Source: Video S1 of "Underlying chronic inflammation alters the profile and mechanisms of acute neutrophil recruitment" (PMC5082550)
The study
The authors cauterise the main vessels supplying the mouse cremaster muscle to cause chronic ischaemia, and compare how sham-operated and post-ischaemic muscles respond to an acute inflammatory stimulus days later.

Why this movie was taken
It is the sham-surgery half of a pair; the other movie shows post-ischaemic tissue. The mouse is LysM-GFP, so neutrophils carry GFP. Seven days after sham surgery the vessels were labelled with fluorescent anti-PECAM-1 antibody (endothelium), and the muscle was exteriorised, given topical leukotriene B4 (LTB4, 100 nM) and imaged live by confocal microscopy. Single panel on a pale grey background. The colours are not stated; from the frames, red is probably PECAM-1 and blue probably GFP neutrophils. Images were taken every 3 min; the file repeats frames (about 76 distinct of 200). Total duration and start time relative to LTB4 are not stated. No clock, scale bar or label is visible in the first and last frames, so the sham identity rests on the caption.

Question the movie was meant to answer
Where are the neutrophils relative to the different-sized vessels after LTB4 is applied, and does this change over time?

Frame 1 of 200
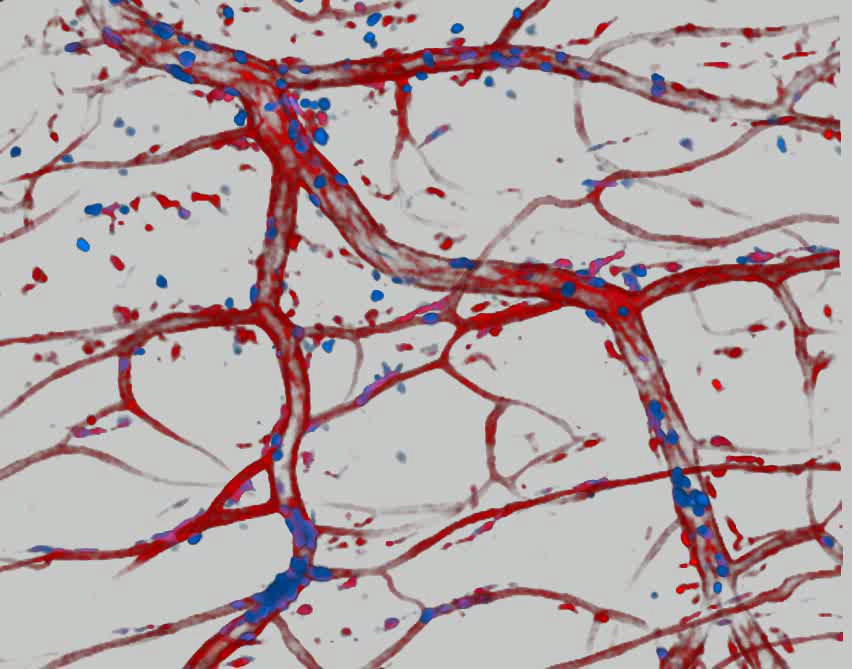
The mouse cremaster's microvessels form a branching network, in which endothelium outlined by anti-PECAM-1 lines wide, probably venular trunks and the narrow capillary-sized branches joining them. GFP-bearing neutrophils travel in the blood. LTB4 acts on their BLT1 receptor and activates β2 integrins; in healthy muscle, known work shows that they then arrest mainly in postcapillary venules, crawl and cross the wall into the tissue. This sham muscle provides the baseline for asking whether earlier ischaemia changes which vessels neutrophils use.

Neutrophils are already unevenly distributed. Rounded cells sit along the wide vessels, several clustered in one trunk, and a dense mass occupies a segment of another near a branch point, while most thin branches hold few. This fits adhesion favoured in venules, although a single frame cannot separate arrested cells from passing ones, and a projection cannot prove they are inside the lumen. Some neutrophils lie clear of any vessel, many near the large upper junction, so some had probably emigrated before filming; surgical exposure could contribute as well as LTB4. Elongated cells carrying both signals beside vessels may be perivascular macrophages, since LysM also marks myeloid cells and phagocytes can take up antibody.

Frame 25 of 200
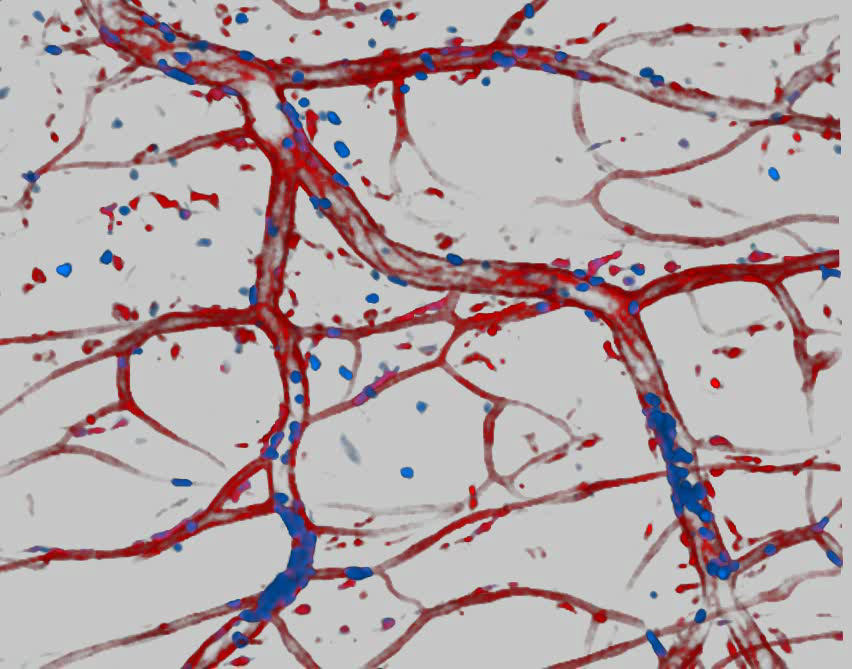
Neutrophils are building up selectively in the wide, probably venular vessels. The loose cluster in the descending trunk has become a long, nearly continuous mass covering almost twice its first area, and the dense mass near the other trunk's branch point has extended along its vessel, with separate cells now lining the segment above it. Most capillary-sized branches remain sparse. Because these masses persist, the cells in them are probably arrested or crawling, consistent with LTB4-activated β2 integrins binding venular endothelium; local aggregation or slow flow could contribute.

The build-up is gradual: the first image is simply held, then three time points, about 9 min in all, each add cells to both masses, as expected if neutrophils are captured one after another from flowing blood. Between vessels, neutrophils change position and shape, suggesting interstitial migration, but no wall crossing can be followed. The elongated double-positive cell beside a thin branch stays put, favouring a resident macrophage. The PECAM-1 gap at the upper junction is probably wall leaving the imaged volume, not endothelial loss.

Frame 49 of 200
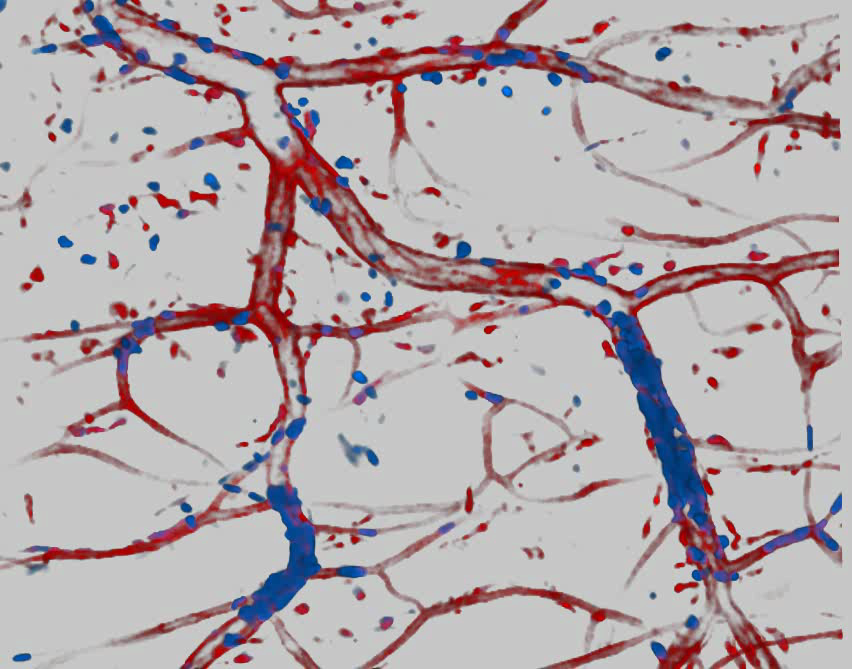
Neutrophil build-up is now progressive and highly local. The mass in the descending trunk lengthens towards the upper branch point and becomes nearly continuous across the vessel's width, more than doubling in about 18 min, while its lower end thins to scattered cells. New cells probably adhere at the advancing edge or to neutrophils already there, perhaps helped by slowed flow and neutrophil-released LTB4. Some may crawl upwards, and a projection cannot distinguish a lined wall from a plugged lumen. The other mass also thickens, by about half, and creeps up its vessel. The wide diagonal trunk stays only sparsely lined, so diameter alone does not set where neutrophils collect.

Smaller vessels now take part too: cells gather step by step where the arched side branch divides, and more line a narrow branch beside the descending trunk's lower end. Interstitial neutrophils keep moving, but their overall number stays level, so recruitment is so far mainly into vessels. Several capillaries fade along with the double-positive cell beside one, as the imaged depth drifts slowly, so sparse cells there are weaker evidence of exclusion.

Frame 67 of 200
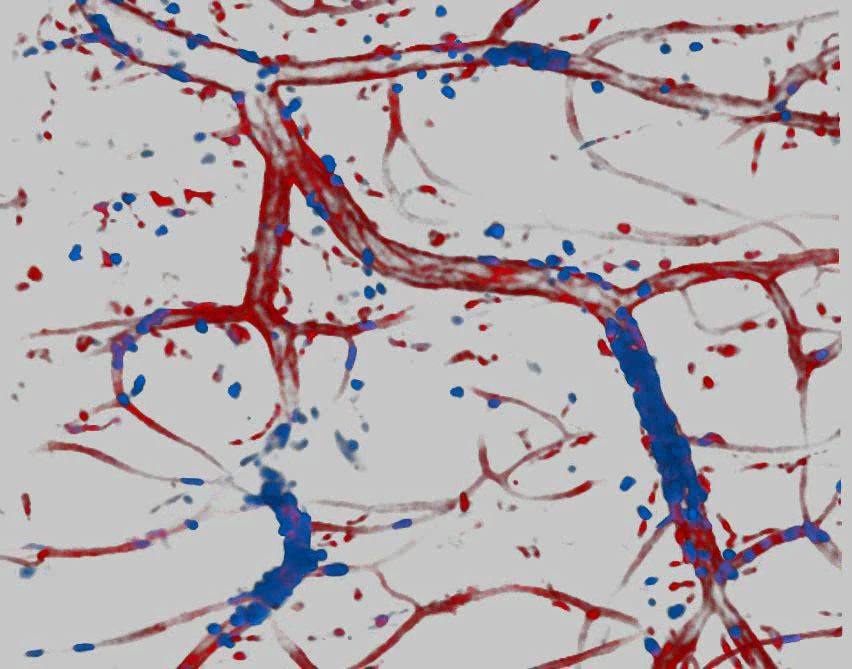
Neutrophils now collect in a third vessel: where the upper trunk meets its branches, cells already lodged there draw closer over several time points and join into a compact cluster in the last step. The cluster's area grows by only about a quarter in that step, so neighbours crawling together plus continued capture from blood can explain it; arrival of an aggregate is not needed. The imaged depth also shifts, as PECAM-1 partly returns at the upper junction and fades above the lower-left mass, so some cells may simply have come into view. That return supports the earlier reading of the gap.

The descending trunk's mass persists across the vessel but hardly grows, while the wide diagonal trunk keeps only single cells. Beside the mass, two neutrophils first bulge from its lower flank, then sit against the wall and finally lie in clear tissue, the first sign of emigration from a packed vessel. In a thin side branch a neutrophil lies elongated along the vessel, probably squeezed inside.

Two neutrophils appear at the arched branch's inner edge, then lie free in the enclosed tissue and keep moving. This suggests emigration from a smaller vessel too, although no crossing is resolved.

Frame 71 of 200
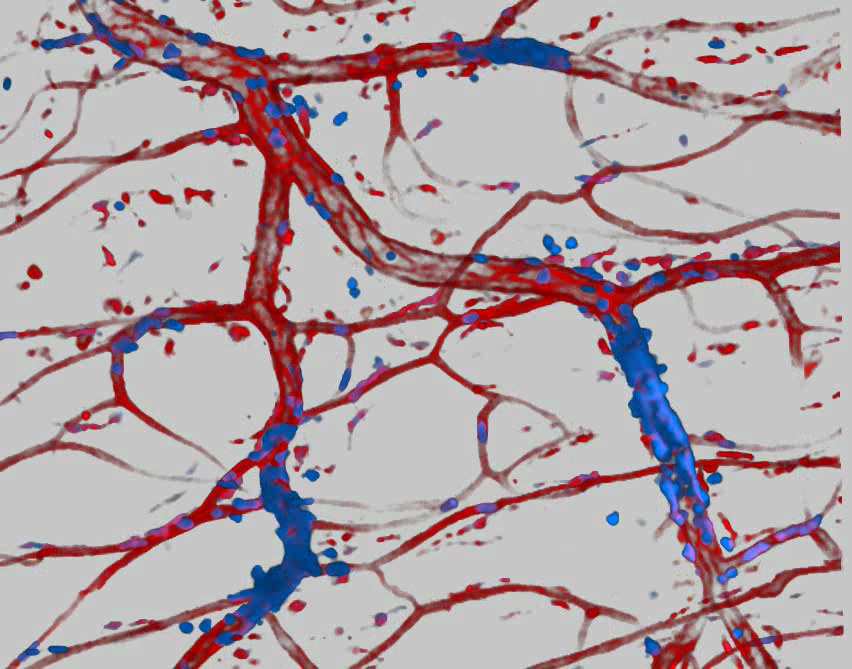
The neutrophil masses persist while the imaged depth changes, making this a better test of where neutrophils collect. In a single time step PECAM-1 shows many more thin vessels, some crossing over the trunks, and the upper junction closes. Vessels do not grow this fast, and these are the same capillaries seen when filming began, so the imaged depth has returned to about its starting level after drifting. This confirms that the earlier gap was not endothelial loss. The recovered capillaries hold only scattered, often elongated neutrophils, which strengthens the case that dense accumulation favours larger, probably venular segments.

The upper-trunk cluster remains and looks fuller, which argues against a passing aggregate and fits sustained adhesion. The lower-left mass now joins a PECAM-1-lined vessel above it, so its apparent upward extension is partly recovered view. At the descending trunk's lower end, neutrophils line both sides with gaps between them, suggesting wall adhesion rather than a complete plug there; higher up, a few cells now bulge beyond the vessel outline.

Free neutrophils inside the arched loop are gone, having migrated or left the volume. Changes in interstitial number cannot be interpreted across this shift.

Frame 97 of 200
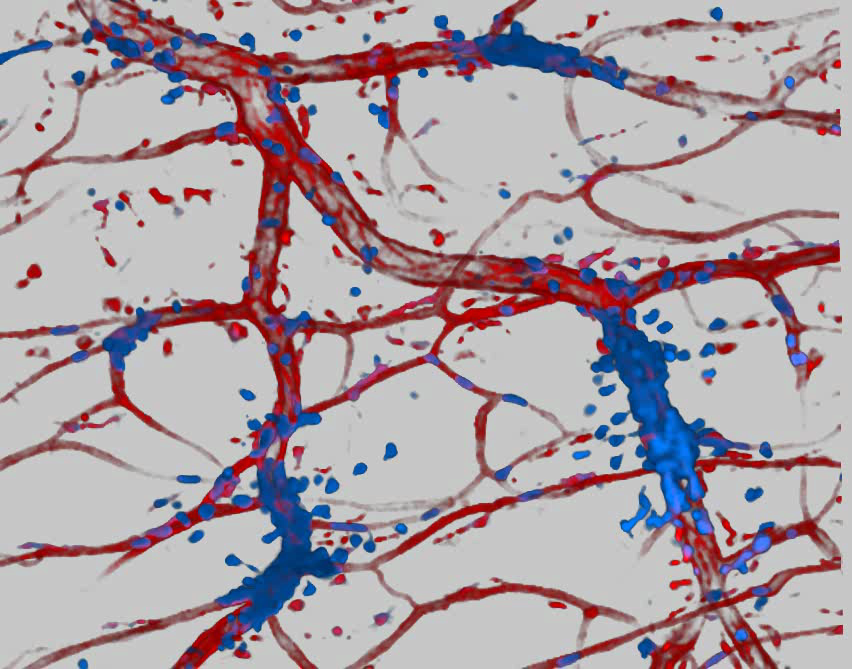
Neutrophils are now leaving the packed venules in numbers and spreading into the muscle. Along the descending trunk the smooth mass becomes knobbly along most of its length as cells bulge beyond the vessel outline. Separate neutrophils then appear beside its upper part, followed by a looser crowd on the opposite side that moves outward. The lower-left mass sheds cells in the same way. PECAM-1-lined vessels stay largely in view, so a depth shift is an unlikely cause; this is the strongest evidence so far for emigration, although endothelial crossing itself remains unresolved.

The trunk's mass widens rather than emptying, its area growing by more than half in about 18 min, so new arrivals probably replace leavers and part of it now lies outside the endothelium, perhaps held by the pericyte and basement-membrane layer. The upper cluster extends along its branch with few cells escaping, so accumulation and exit are not tightly matched. Neutrophils also string out single file in a small right-hand branch, while the wide diagonal trunk stays sparsely lined.

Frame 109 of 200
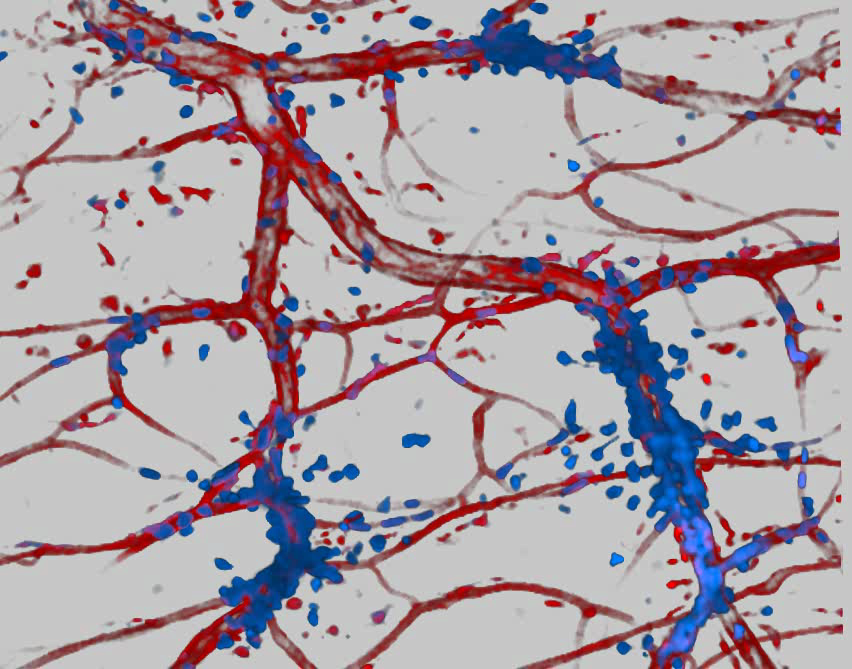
Neutrophils are filling a new stretch of vessel while the older masses shift from inside the vessels to around them. Below the descending trunk, cells first pack one branch beneath the lower junction, then line the gap and side branch, until a continuous column joins the trunk's mass. The branch fills in one step, pointing to capture from blood, perhaps aided by slow flow. These newcomers are smooth-edged and overlap PECAM-1 signal, so they are probably luminal; the lower trunk, earlier lined with gaps, is now nearly filled.

Higher up, PECAM-1 reappears along the mass's midline while knobbly neutrophils flank it and free cells spread into muscle on both sides. The lower-left mass changes similarly. This suggests exit is beginning to outpace arrival there, leaving a perivascular sleeve, although a small depth change could also expose the wall. The upper cluster, which had released few cells, now bulges too, so its emigration may simply lag. The wide diagonal trunk remains sparsely lined.

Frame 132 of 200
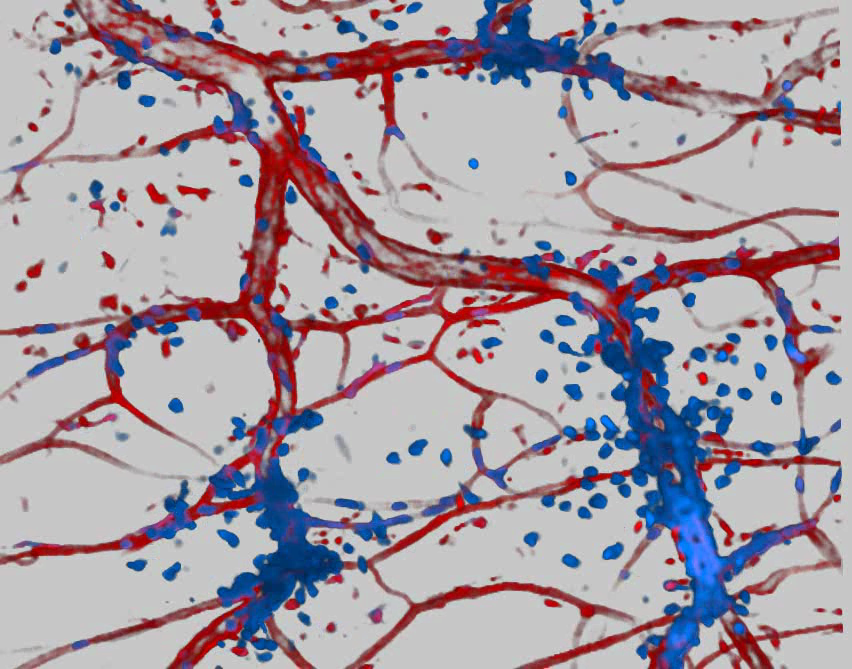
Emigration has become sustained dispersal: neutrophils leave the neighbourhood of the descending trunk step by step and spread several cell lengths into the muscle on both sides. The PECAM-1-lined vessels stay largely in register, so a depth change is unlikely to explain this. The cells space out rather than converge on a focus, which fits broadly applied LTB4 stimulating motility more than swarming.

At the trunk's upper end the cuff thins near the junction and more endothelium shows through, strengthening the view that exit there now exceeds arrival. The middle remains thick and knobbly, so replenishment or perivascular retention probably continues. The later-filled lower segment stays smooth and packed, with only a few bulges near its lower end, consistent with emigration lagging behind adhesion.

The upper cluster also loosens into neighbouring tissue. New adhesion has not stopped: at the large upper junction a small clump appears on the wall where a thin branch enters, then lengthens along it. Beside the lower-left mass, elongated neutrophils string along a capillary-sized branch, probably inside it, so small vessels are not excluded. The wide diagonal trunk still recruits few.

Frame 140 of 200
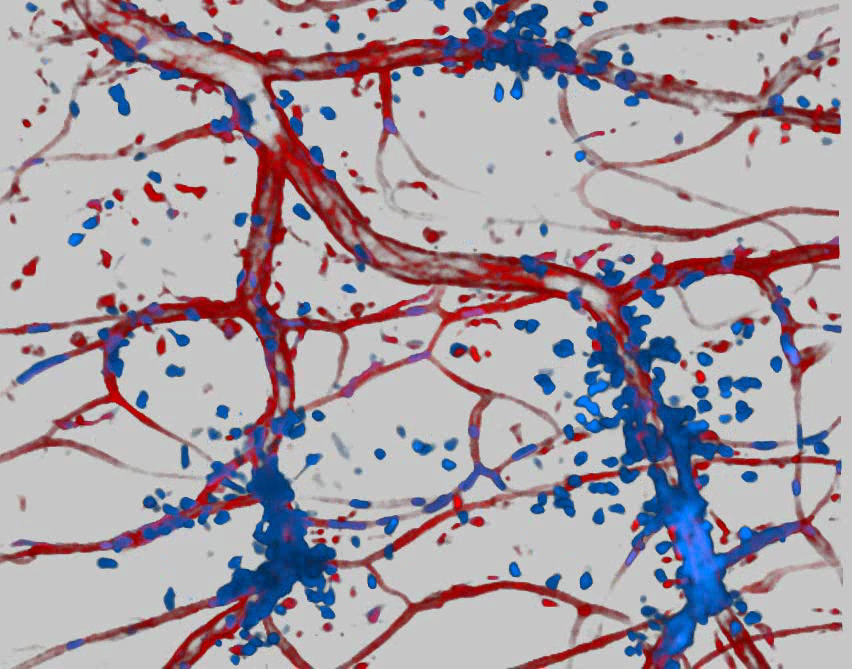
Emigration is now dismantling the packed column from its upper end downward. In the descending trunk's upper and middle parts, the mass breaks into separate neutrophils on both sides, and the PECAM-1-lined wall reappears as a longer strip between them. The surrounding vessels stay in register, which supports real redistribution from lumen to perivascular tissue and further weakens the depth-change alternative. Many cells remain close beside the wall, so they probably leave the perivascular layer more slowly than they reach it, although fresh arrivals could also maintain the cuff.

The later-filled segment below still has a smooth, dense core, but more bulges now appear at its upper edge and lower end, where some endothelium also shows. This supports the idea that exit lags behind adhesion.

The upper cluster opens into individual neutrophils on both sides of its vessel, confirming its delayed dispersal. The lower-left mass loosens less. Elongated neutrophils persist in capillary-sized branches, and the wide diagonal trunk remains sparsely lined, so exit is still concentrated at the earlier accumulation sites.

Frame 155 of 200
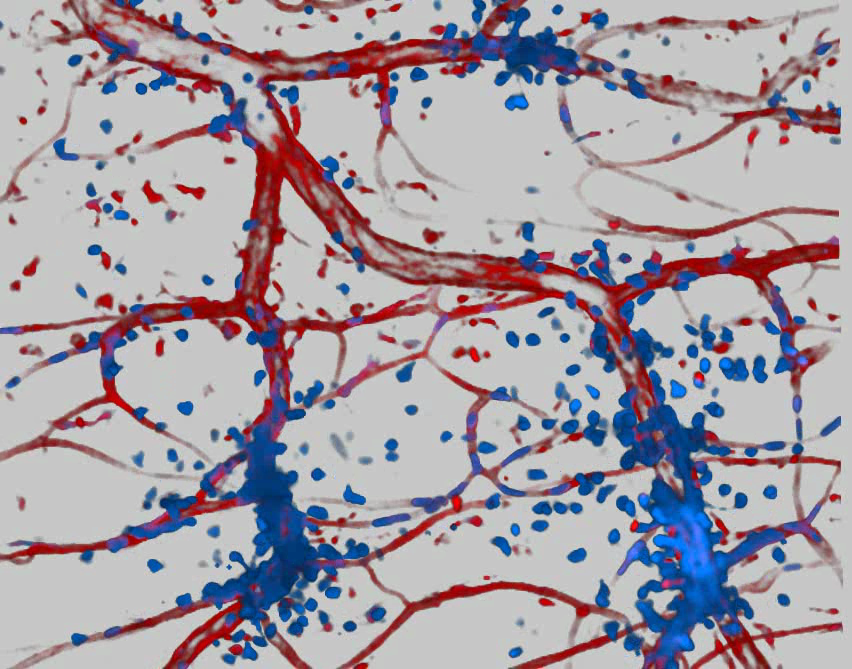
Emigration has now reached the later-filled lower segment of the descending trunk, as expected if exit lags behind adhesion. Its smooth core turns knobbly from the edges inward, neutrophils separate on both sides, and a PECAM-1-lined gap opens between it and the cuff above. Higher up, more wall is bared and cells scatter farther into the muscle, but a tight collar persists around the middle, suggesting that perivascular retention or continued supply is local. Neutrophils also appear in tissue just above the upper junction, so dispersal is not one-directional.

The lower-left mass does both things at once: it sheds cells around its lower end while a smooth-edged column extends up its feeding or draining vessel, most clearly in the last step. Recruitment has therefore probably not stopped. The upper cluster shrinks to a compact remnant with loose cells nearby, consistent with exit outpacing arrival. Elongated neutrophils change position within capillary-sized branches, suggesting slow passage or crawling, and the wide diagonal trunk remains sparsely lined.

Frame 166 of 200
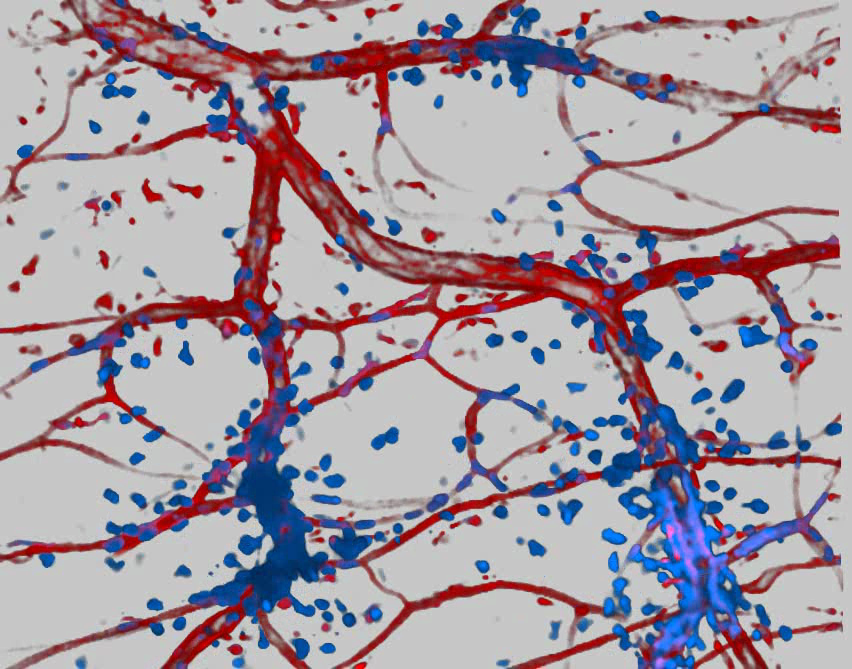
Emigration continues to loosen the later-filled lower segment of the descending trunk. Neutrophils peel off its left flank step by step, first as fingers still attached to the mass and then as separate cells with clear tissue between them and the vessel. Above it, the perivascular collar thins and breaks into smaller groups, so retention there looks temporary. The row of neutrophils in the muscle beside the upper trunk also scatters, again without converging on a focus.

In the last step, PECAM-1 overlaps the lower core along its length, as though endothelium were reappearing among the neutrophils. However, the upper junction closes, a capillary appears across the trunk and another fades at the same time, so a depth shift probably explains much of this sudden exposure.

The lower-left mass stays dense despite cells around it, suggesting continued supply or slow exit. The upper remnant looks smoother and longer after the shift, so its earlier shrinkage may have been partly optical. The wide diagonal trunk still holds only scattered cells.

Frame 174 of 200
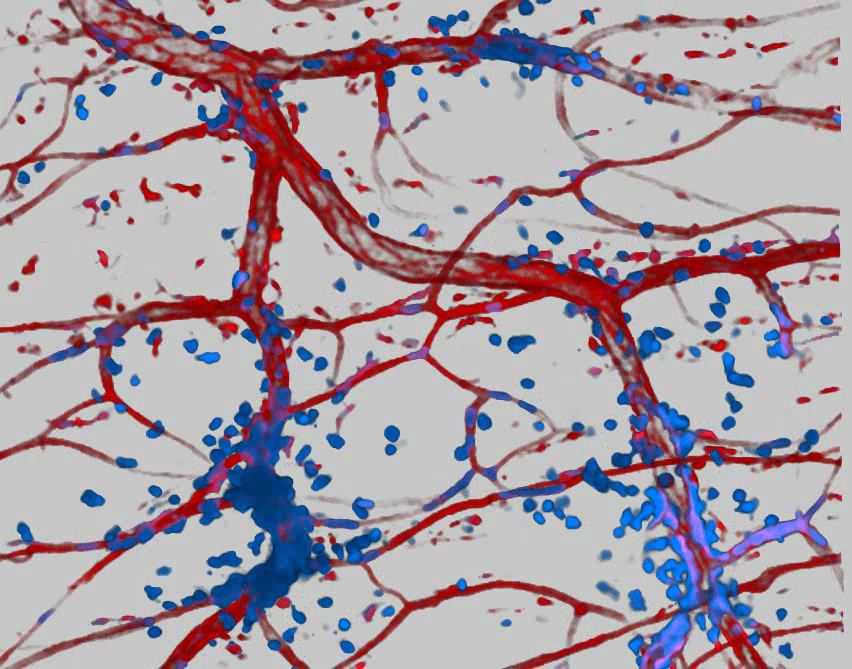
Neutrophil exit now splits the later-filled lower segment of the descending trunk into a shrinking core and a perivascular fringe. The left flank first forms thick lobes beside the vessel, then breaks into separate cells, while a PECAM-1-lined strip lengthens downward towards the side branch. The collar above also thins to small groups. A capillary arching over the wide diagonal trunk, seen at earlier depths, reappears abruptly as the upper junction closes, so a depth shift probably contributes to the newly visible wall; the lobes' later break-up is better explained by migration.

The side branch stays smoothly filled, with GFP and PECAM-1 overlapping and few cells beside it, so its neutrophils are probably still luminal.

The lower-left mass, which has been shedding cells for some time, frays further at its upper end, where bulges and free cells surround the once smooth column. Its core remains packed and its footprint still grows slightly while the descending trunk's shrinks. Continued supply or slow release therefore fits better than emigration only now beginning. The upper remnant is narrower with fewer cells below it, but the depth change makes that ambiguous.

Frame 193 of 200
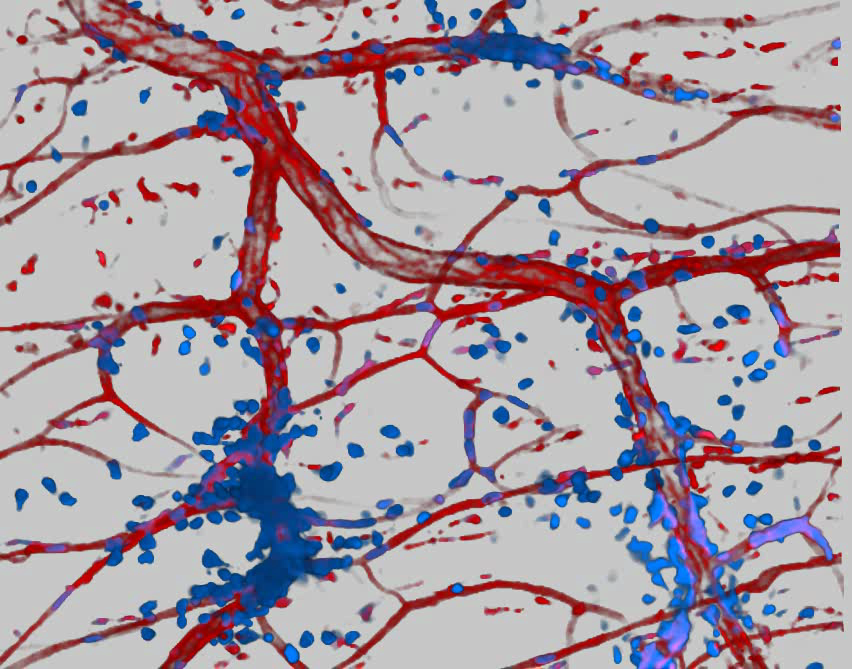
Neutrophils continue to disperse around the descending trunk: the PECAM-1-lined wall shows as a longer strip between two fringes, and some cells lie farther out in the muscle. Others beside the lower segment rejoin into a branching cuff, so contact near the vessel is dynamic rather than a one-way break-up.

The side branch, until now filled, bares its endothelium at the trunk end while a smooth GFP column persists farther along. Few cells appear beside the cleared stretch, so luminal displacement or crawling is at least as likely as emigration.

The lower-left mass gains a broader fringe at both ends while its core stays dense, so release there continues without visible net loss. The upper remnant is slightly thicker again, so its narrowing was not steady emptying; renewed capture or depth could explain this. The small clump at the mouth of the thin branch entering the upper junction persists. The wide diagonal trunk remains sparse. These changes come in two time steps, about 6 min, after which the last image is simply held, so the stillness does not mean that cells have stopped.

